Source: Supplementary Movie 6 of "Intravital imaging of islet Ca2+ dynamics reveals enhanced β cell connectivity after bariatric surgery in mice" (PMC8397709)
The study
The authors transplant reporter islets into the anterior chamber of the eye of mice fed a high-fat, high-sugar diet, then perform vertical sleeve gastrectomy (VSG, removal of about 60% of the stomach) or sham surgery, and image the same islets through the cornea in the living, anaesthetised animal before and for weeks after surgery.

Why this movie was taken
It is one of the example recordings used to describe and categorise islet calcium activity. It shows one islet in a VSG-treated animal, 10 weeks after surgery. The donor islet is Ins1Cre:GCaMP6f, so beta cells express the calcium sensor (green, brighter when cytosolic calcium rises). Single panel, spinning disk confocal, x20 water-dipping objective, one imaged plane, with focus adjusted by hand to counteract movement. Blood glucose was about 12.5 mmol/L; no glucose was given during the recording as far as stated. Acquisition was 3 frames per second; whether every acquired frame is in this file is not stated. No clock or scale bar in the frames.

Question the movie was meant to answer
What does calcium do over time in the beta cells of this islet, where in the islet do any changes occur, and how are they related between regions?

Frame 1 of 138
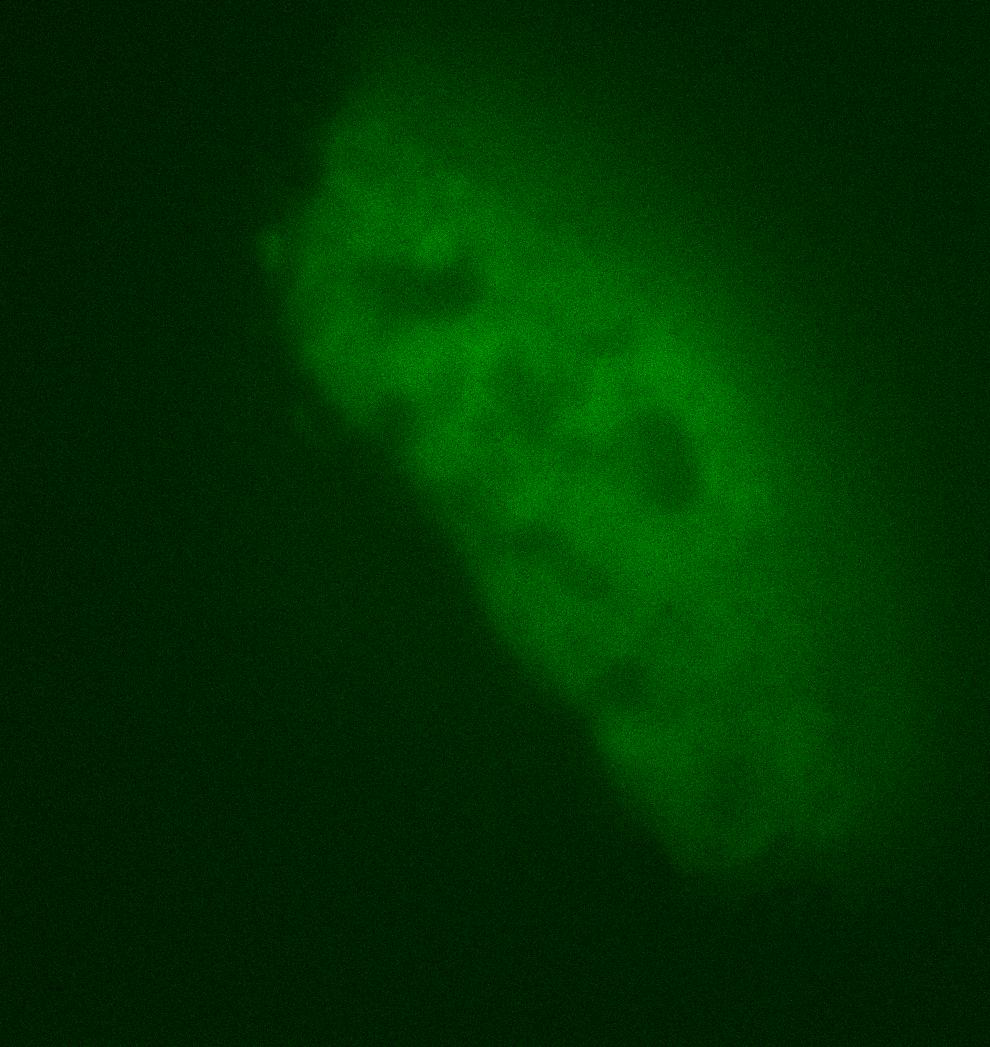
This is a pancreatic islet living in the anterior chamber of a mouse's eye, where host vessels normally grow in and supply it with circulating glucose and hormones. Its beta cells take up and metabolise glucose; the resulting rise in ATP/ADP closes K-ATP channels, the membrane depolarises, and calcium enters through voltage-gated channels to trigger insulin release. In other islets, gap junctions of connexin 36 spread this depolarisation, so calcium can rise as a wave, pulse across the whole islet, or stay confined to patches where coupling or excitability is weak. GCaMP6f in the beta cells reports which of these happens here, ten weeks after VSG. At about 12.5 mmol/L, glucose is above the usual threshold for mouse beta cells, so activity is expected without any added stimulus.

In this first frame, beta cells along the whole elongated islet give a moderate, fairly even signal, slightly stronger in the middle and upper part, with no region standing out as a calcium hotspot. One frame cannot separate resting calcium from a sustained, modest elevation, and the softer far edge is probably tissue out of focus. The dark gaps lack sensor and are probably vessels or clusters of non-beta cells.

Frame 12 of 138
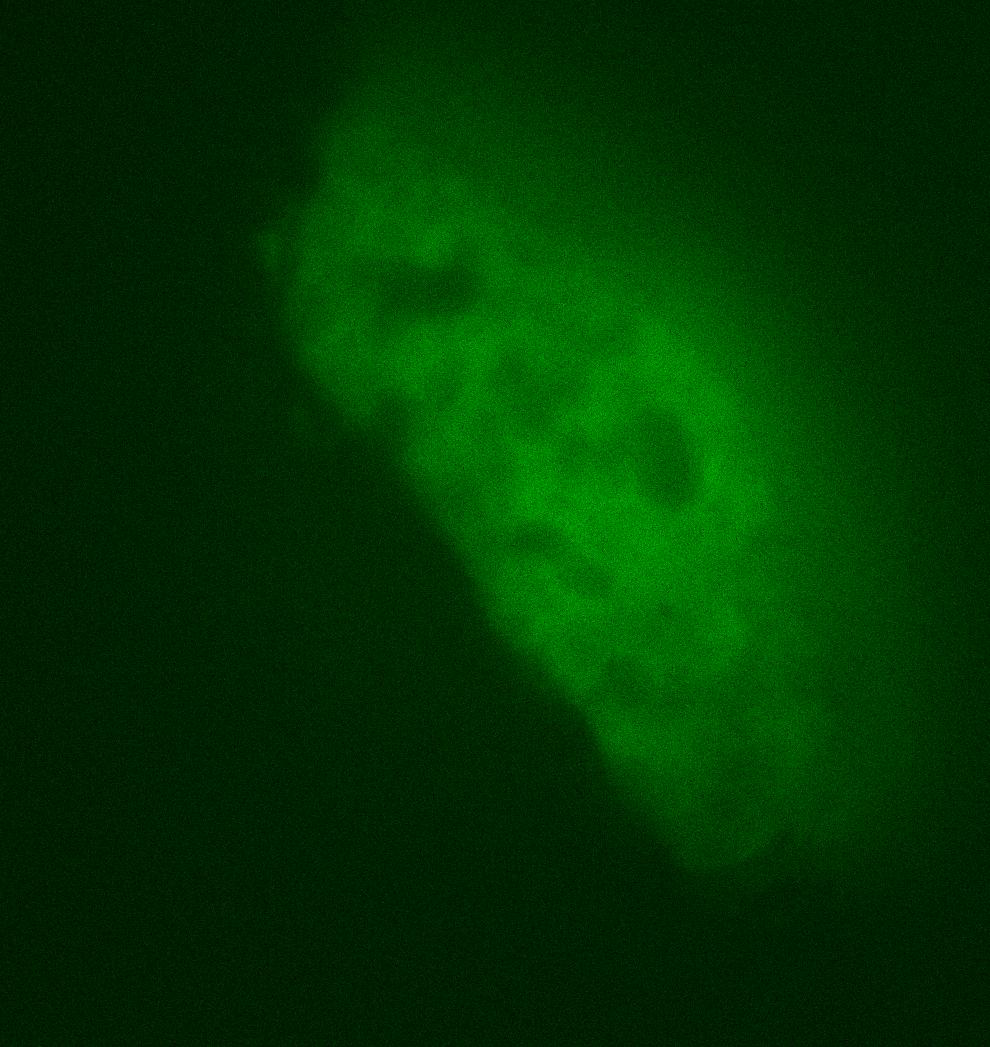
A calcium rise has started in beta cells of the lower middle of the islet, near its sharp inner margin, and is spreading both ways while the upper pole stays quiet. Up to about frame 10 the signal hardly drifts, apart from one blurred moment. At frame 11 GCaMP6f gains about a third in a small patch at that margin. By frame 12 the lower-middle cells are about 50% brighter, those around and below the large gap 30 to 40%, the upper part of the lower end almost 30% and the tip about 12%. A refocus could sharpen this tissue, but a gain that grows outward from one patch while the pole is unchanged is hard to explain by focus.

So many neighbouring cells rise within about two frames, under a second if every acquired frame is kept, that a shared depolarisation opening voltage-gated calcium channels is likely, probably spread through gap junctions, rather than each cell responding separately to slowly changing glucose. The patch is the first site in this plane; the true origin may lie above or below it. The moderate signal in the first frame was therefore below these cells' maximum.

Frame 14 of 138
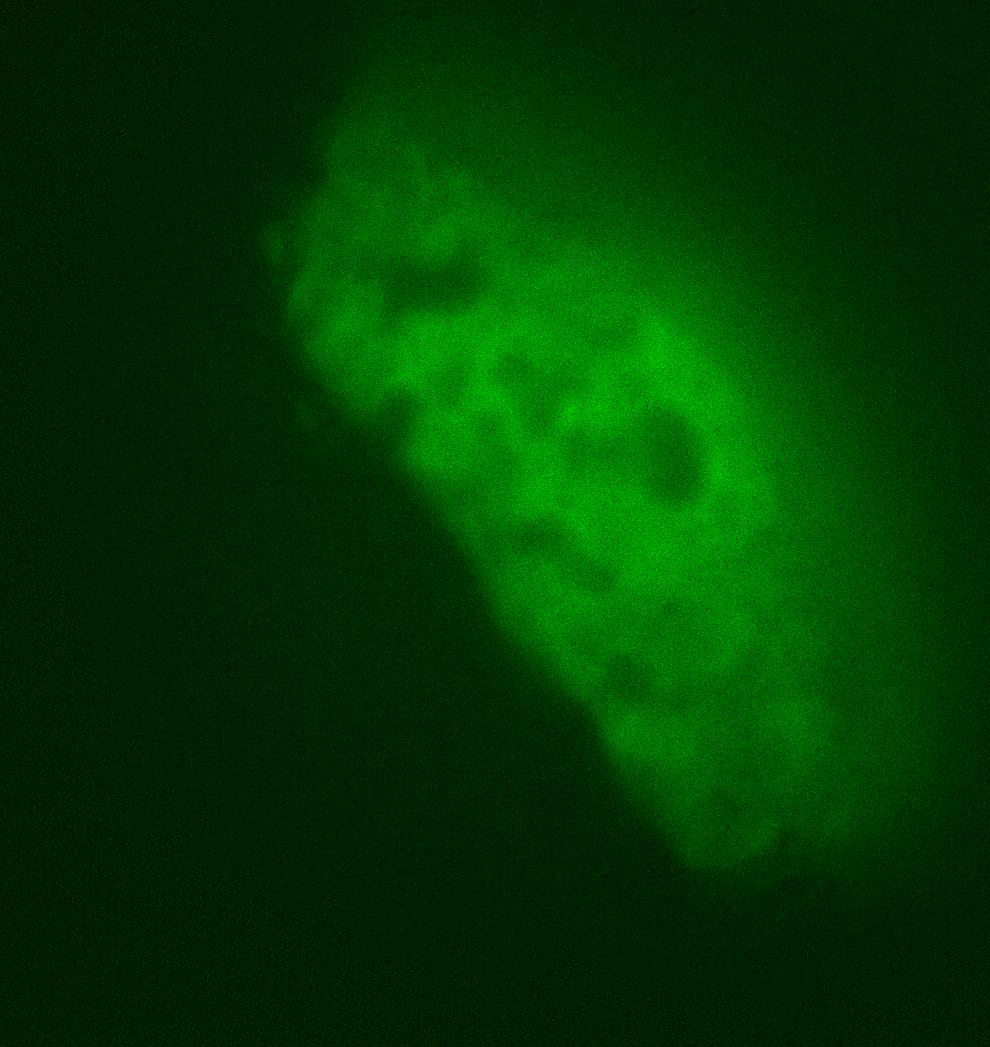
The calcium rise is travelling as a wave in both directions: it has already taken in the lower end and is now recruiting beta cells toward the upper pole. At frame 13 GCaMP6f is up across the centre, around the large gap and in the lower end. By frame 14 the cells between the centre and the upper dark cleft have risen too, those flanking the cleft are beginning, and the pole beyond is still near its starting level. The lower end and its tip have gained about 55 to 60% over their own quiet level, close to the gain around the gap. They look dim only because their signal was low to begin with.

The upper tissue also looks sharper at frame 14, so a focus shift may add to its gain, but the centre had already brightened before that. A delay of a frame or two between neighbouring regions fits depolarisation passing from cell to cell, probably through gap junctions, with each newly recruited cell opening its own voltage-gated calcium channels. The low absolute signal at the tip more likely reflects depth or sensor level than poor recruitment.

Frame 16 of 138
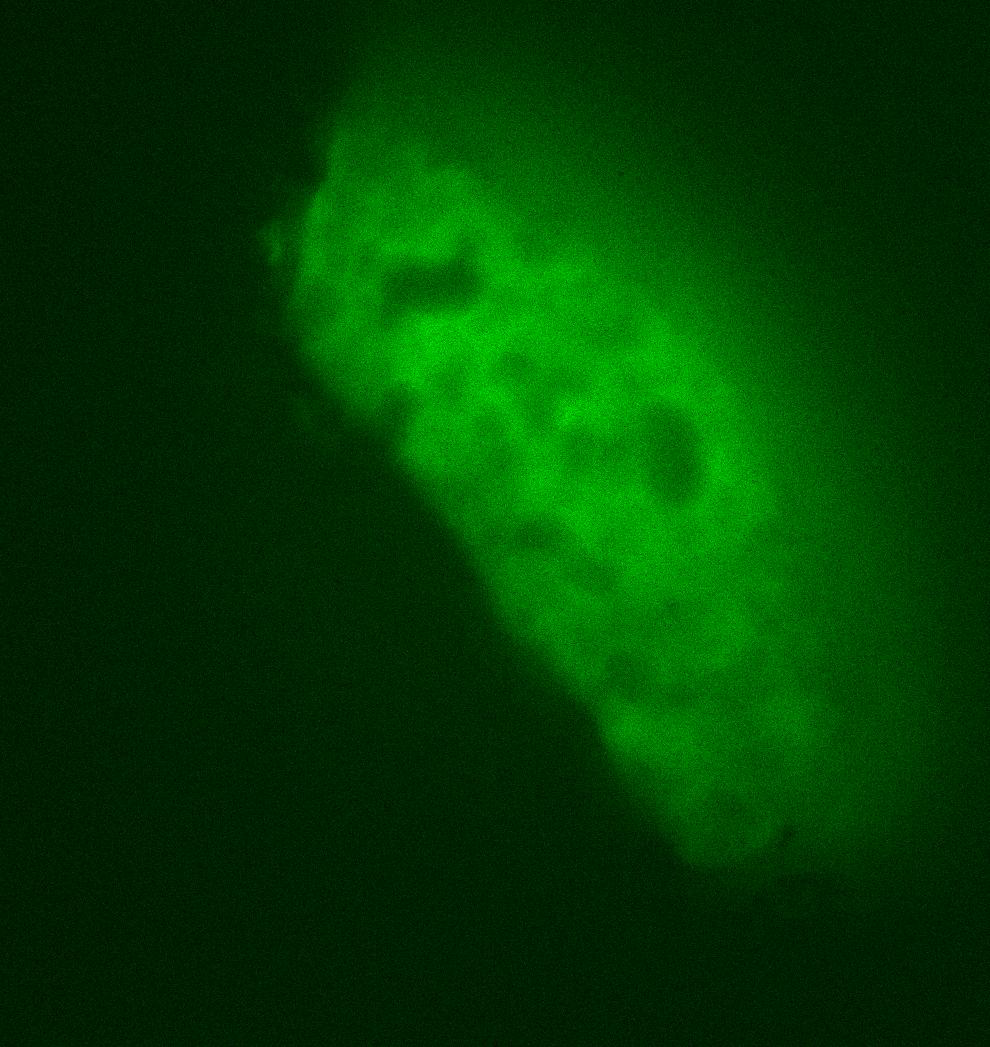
The calcium rise has now reached the beta cells of the upper pole, so the whole islet is elevated at once. At frame 15 GCaMP6f strengthens in the cells just below the upper dark cleft, with the pole beyond still lagging; by frame 16 the cells above and beside the cleft have brightened too. The pole reaches half of its early rise about three frames after the lower middle, roughly one second if no frames were dropped. This order supports a wave crossing from the lower middle to the pole, probably as each depolarised cell passes current through gap junctions to its neighbours. The pole's margin also sharpens at frame 16, so refocusing may exaggerate that last step.

No region falls as the pole joins, so calcium outlasts the crossing time, although GCaMP6f's own decay could prolong the signal. All regions, the lower tip included, now stand at about 1.6 to 1.7 times their own quiet level. The recruitment is therefore much more even than the raw brightness suggests.

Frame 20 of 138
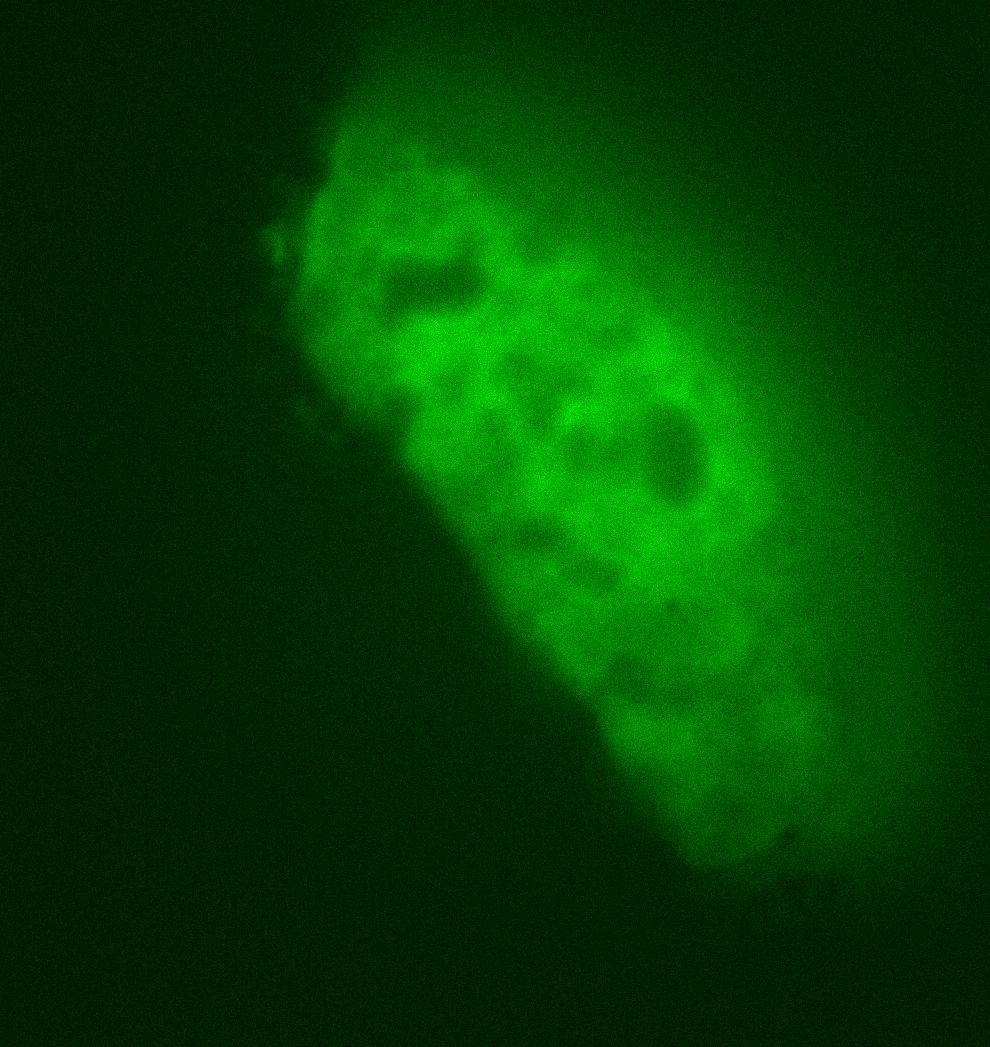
After the fast wave, beta cells throughout the islet enter a second, slower phase of calcium rise, with no recovery in any region. GCaMP6f pauses around frame 17, then climbs gradually. By frame 20 all regions have moved from about 1.55 to 1.65 times their quiet level to about 1.7 to 1.95 times. The lower middle and the tissue around the gap climb over frames 18 to 20, the pole mainly at frame 20, and the lower end gains as well. No region makes an isolated jump.

The fast phase probably marks the moment each cell begins to fire, and the slow one the build-up that follows, as voltage-gated channels keep admitting calcium faster than pumps remove it and the sensor catches up. Release from internal stores could add to it, but nothing here reports the stores. Because the climb is shared across the islet rather than confined to a central territory, it looks like the continuation of one response, not a second burst.

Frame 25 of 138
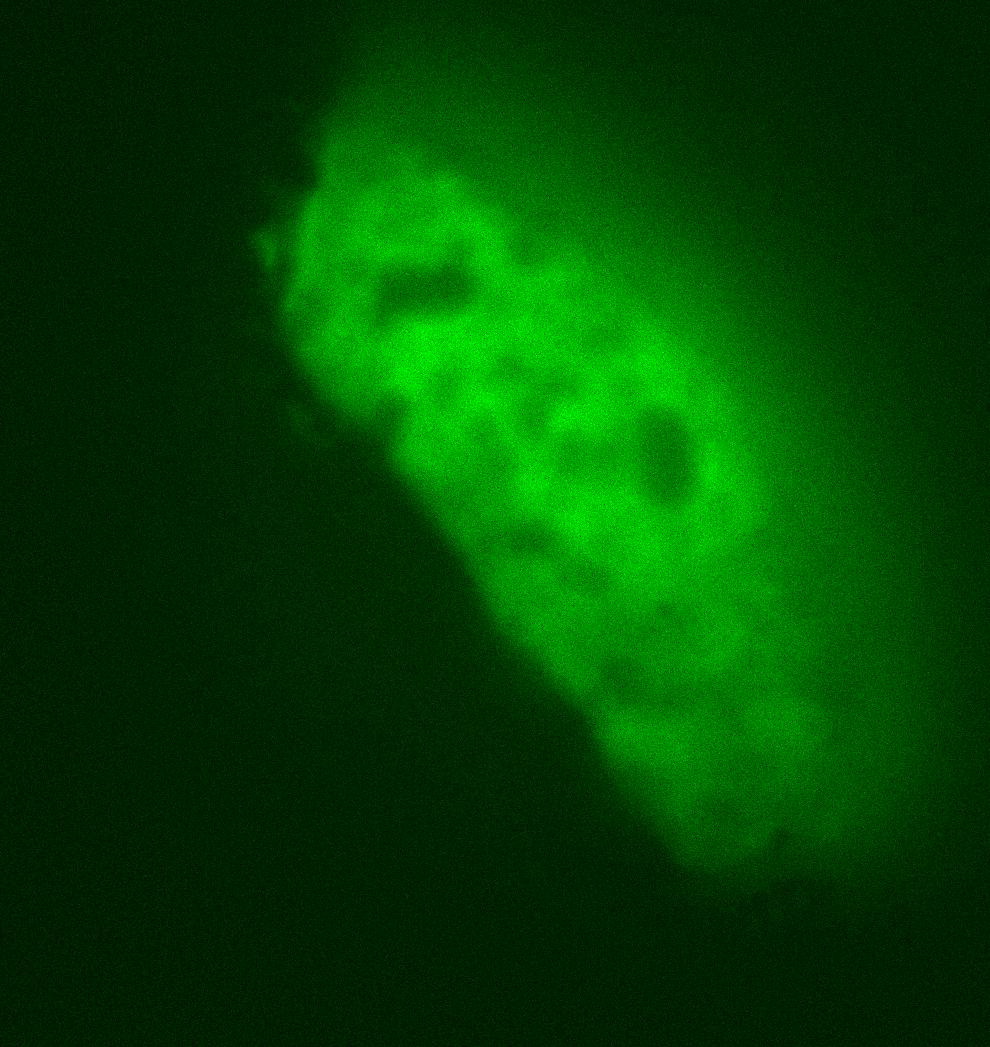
The beta cells continue the slow climb, and by frame 25 calcium stands at about twice the quiet level from the upper pole to the lower end. GCaMP6f rises through frames 21 and 22, dips by about 5 to 6% in the pole and just below the cleft at frame 23, and recovers at frames 24 and 25. The lower end does not share the dip. A brief pause in firing in the upper part or a small movement could each explain it.

The pole, which joined last, has caught up with the centre, so its lower level at frame 20 was a lag rather than a weaker response. There is no sign of a second front crossing the islet, because the regions rise together within their flicker. The shared climb fits a coupled network in which all cells are now firing and calcium entry still exceeds removal. The lower tip is the dimmest region in raw signal, yet its gain, about 1.9-fold, is close to that of the rest.

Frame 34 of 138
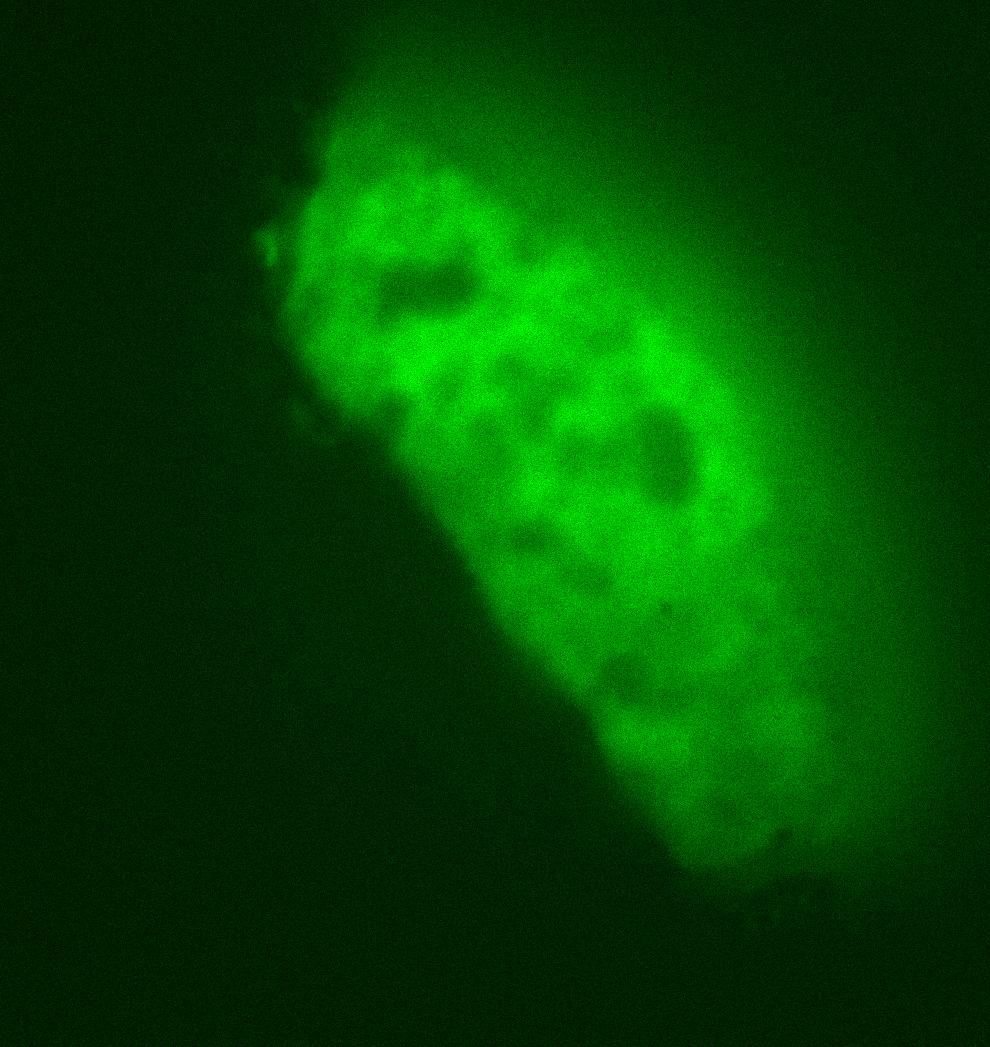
The beta cells of the whole islet are still gaining calcium, but more slowly, as the response approaches a plateau. From frame 25 to 34 GCaMP6f rises from about twice the quiet level to about 2.1 to 2.3 times, in the pole, along the outer flank, around the large gap and in the lower end alike. The band below the cleft, which was ahead, hardly gains further. The edge of the gap is no crisper than at frame 25, so sharper focus is not an obvious cause.

The elevation has lasted more than twenty frames, about seven seconds if none were dropped. That is too long for slow GCaMP6f decay alone, so calcium entry through voltage-gated channels probably continues, increasingly balanced by pumping. Each region also fluctuates by 3 to 5% from frame to frame, compared with about 1% before the rise, and the regions do not fluctuate together. Focus should disturb bright and quiet tissue in similar proportion, so part of this may be rapid, incompletely shared bursts of firing sampled too slowly to follow.

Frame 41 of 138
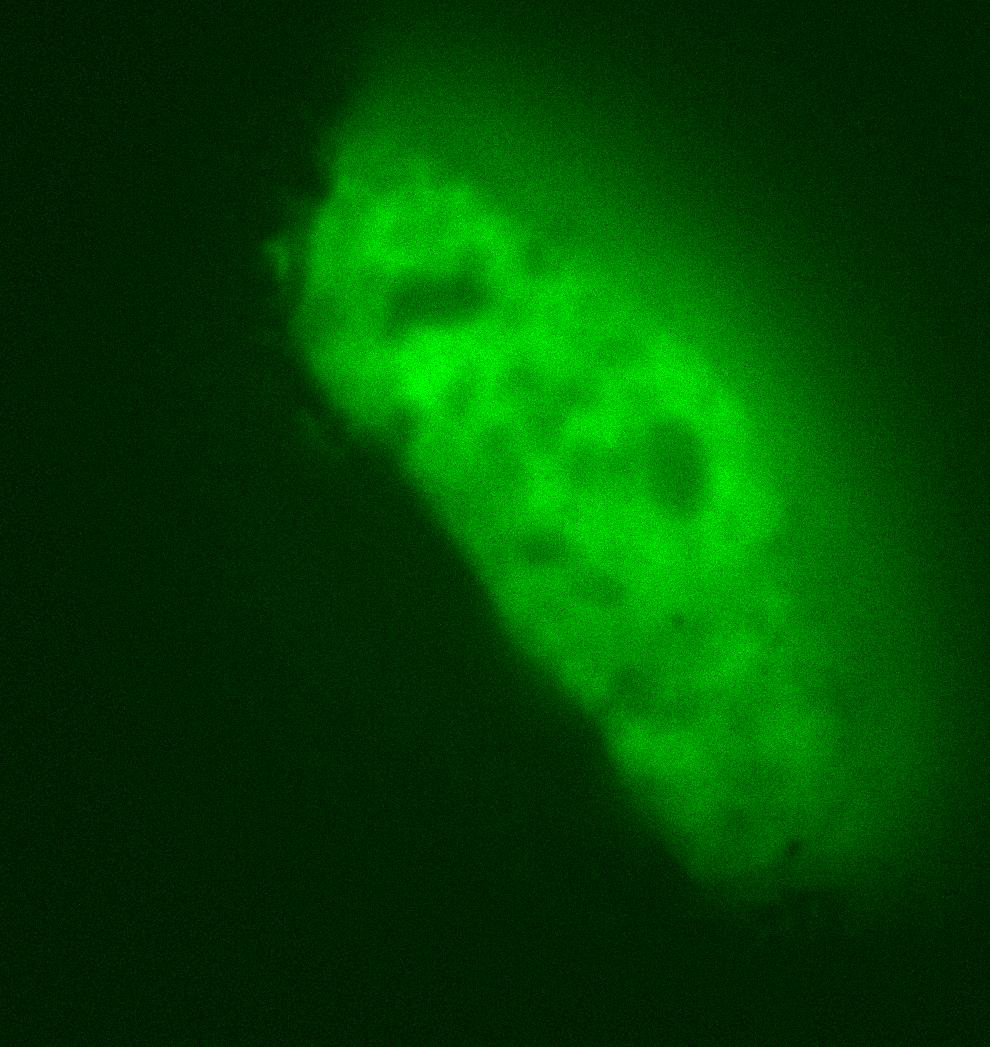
The beta cells hold their calcium plateau across the whole islet, with no new wave and no recovery. From frame 34 to 41 GCaMP6f stays near 2.1 to 2.3 times the quiet level in the pole, the centre, around the gap and in the lower end. Differences between single frames remain within the few-percent flicker. The whole islet shifts at frame 41, so small apparent losses in that frame carry little weight.

The slow climb has therefore levelled off. Calcium entry and removal are probably near balance, with depolarised cells still firing. The lower end has reached the same proportional plateau as the regions above it, which argues against weak coupling or low excitability there. Its tip is dimmer only in raw signal, probably because it lies deeper or partly out of the imaged plane.

